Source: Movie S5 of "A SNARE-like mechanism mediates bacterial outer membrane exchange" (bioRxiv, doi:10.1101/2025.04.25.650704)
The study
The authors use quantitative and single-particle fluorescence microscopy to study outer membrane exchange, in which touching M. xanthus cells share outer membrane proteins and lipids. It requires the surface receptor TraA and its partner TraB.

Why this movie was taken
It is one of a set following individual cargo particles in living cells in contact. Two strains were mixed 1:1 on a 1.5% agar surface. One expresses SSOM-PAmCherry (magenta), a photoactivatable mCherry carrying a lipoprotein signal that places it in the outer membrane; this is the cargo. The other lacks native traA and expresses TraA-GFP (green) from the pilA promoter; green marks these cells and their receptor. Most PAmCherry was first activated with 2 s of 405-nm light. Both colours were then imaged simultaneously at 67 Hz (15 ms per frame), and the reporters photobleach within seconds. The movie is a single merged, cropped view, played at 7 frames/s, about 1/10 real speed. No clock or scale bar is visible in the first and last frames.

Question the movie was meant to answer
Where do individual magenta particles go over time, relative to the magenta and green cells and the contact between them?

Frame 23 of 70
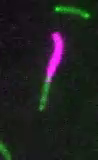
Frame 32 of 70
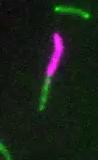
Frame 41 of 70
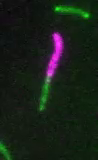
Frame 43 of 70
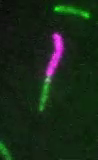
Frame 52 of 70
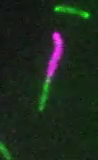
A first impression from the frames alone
A compact cargo spot sits on the partner's side of the junction, nearly fixed for about 0.5 s and separated from the donor by a gap. Seen: signal extends past the donor edge at frame 23, narrows to a pinkish compact spot by frames 28-30, and is still distinct from the donor at frames 40-58. Its position changes little, roughly 0.1-0.2 µm if the donor is 5 µm long. The gap between spot and donor argues against simple donor glare. Inference: one or a few SSOM-PAmCherry molecules have crossed, or are held inside the contact. Known: slow lipoprotein diffusion in outer membranes (about 0.02 µm²/s for a lipid-anchored PAmCherry in E. coli, cited in the notes) would also keep cargo near the entry point, so confinement is possible but unproven. Frames 23, 45 and 67 look like full image refreshes, so the real arrival could be anywhere between frames 2 and 23.

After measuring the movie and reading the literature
Crossing spot is published; its stillness is unproven
In this one movie a labelled membrane protein appears briefly just inside a touching bacterium, as the authors already report, but its apparent half-second pause there cannot be told apart from a pale junction patch in a heavily compressed file.

The decisive tests, a raw cargo channel and pairs lacking TraA or TraB, are not available, and this is one junction in one movie. What follows concerns that event only.

The first reader saw a compact cargo spot just past the donor pole, nearly still for half a second. The early part holds up. In frames 23-38 a separate red-colour peak lies beyond the donor edge in 14 of 16 frames, against 4 of 22 beforehand. From frame 39 to 58 a bump remains, but a separate red peak occurs in 2 of 20 frames, and the bump sits on a green peak (0.07 px apart, r = 0.94) that lasts to frame 70. I infer that the eye passes from a particle to a pale junction patch.

How strong is that inference? I added artificial magenta spots to frames 39-58. Spots about as strong as the real one (amplitudes 40-60) were found in 11-15 of 20 frames, weak ones in 7, and spots deeper in the partner almost never. So a full-strength fixed particle is unlikely in those frames, but a weaker one is possible. Junction magenta also stays above its starting level in frames 39-58, 88-93 against 64, and falls only slightly afterwards. That counts against a purely green patch. The file is also refreshed abruptly at several frames, including 23 and 59, and largely frozen in between, so arrival, departure and small drifts are unreadable.

Published Fig. 5A is cleaner. A pale patch sits at the pole before and after the event, while a distinct magenta dot enters the partner, is deepest at 625 ms and is back at the donor by 1045 ms. The movie cannot itself confirm that excursion, and the time alignment is approximate. TraA-GFP foci do form at contacts (Fig. 2), which could supply the green maximum; I have not tested that.

Confinement is not established. Free diffusion at the paper's 0.21 um2/s gives a range this small in 0.09% of runs at 80 nm per pixel but 22% at 160 nm, and the scale is unsettled. In Movie S6 a cargo spot clearly moves within a recipient; Movie S7 could not be tracked.

The paper reports this event: six of 39 particles entered recipients and returned, with Movie S5 as the example, diffusing about as fast as in isolated cells. Earlier papers I opened showed contact-zone transfer in bulk and two-way cargo exchange. The crossing is published; the pause is unproven; what remains is a caution about reading compressed merges.

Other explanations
Same particle throughout, moving but smeared and frozen by compression (0.25): for, excess junction magenta in 39-58 and Fig. 5A particle at 730-940 ms; against, colour peak in only 2/20 frames.
Held or slow cargo at the contact (0.08): for, range 2.6 px; free 1D diffusion at D = 0.21 um2/s gives range <=3 px in 0.09% of runs at 80 nm/px. Against, 22% at 160 nm/px, and Fig. 5A shows movement. The first reader's E. coli value (0.02) is tenfold below the D measured in this paper.
Glare or codec only, no particle (0.05): for, refreshes coincide with its first appearance at frame 23; against, 14/16 frames and distinct dots in Fig. 5A.
Donor tip over the partner (0.02): Fig. 5A phase outlines show end-to-end cells, too coarse to exclude small overlap.

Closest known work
PMC12045341 (opened; version 2 of the source preprint) is nearest: same movie, same particle, transfer and return with free diffusion; no dwell claimed. Left as new: nothing biological, only the caution that the movie's late spot is not separable magenta.
PMC3721248 (opened): contact-dependent transfer of OM sfGFP and DiO, first at the contact zone, over minutes; not single particles.
PMC6626042 (opened): TraA constrained in contact clusters, SSOM cargo exchanged both ways, SSOM-GFP diffuses faster than TraA/TraB; ensemble FRAP.
PMC5562445 (not opened, abstract only): serial transfer of SitA toxins.

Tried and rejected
Treating frames 23-58 as one track: rejected as unproven. Treating the late bump as purely green: also rejected, since junction magenta stays above baseline. Using the movie to test the 625 ms excursion: rejected, since injected spots at 19 px are missed. Injection test limits: it simulates chroma subsampling and rounding, not the real codec. S6 tracking first locked on the lower donor; a narrower region gave (29,60) in frames 26-32 to (34,54) at 46 and (38,48) at 50-52, with a few mis-locks, and frames 1-18 at the donor edge. S7 tracking failed. Diffusion coefficient from S5: not attempted, scale and frozen blocks.

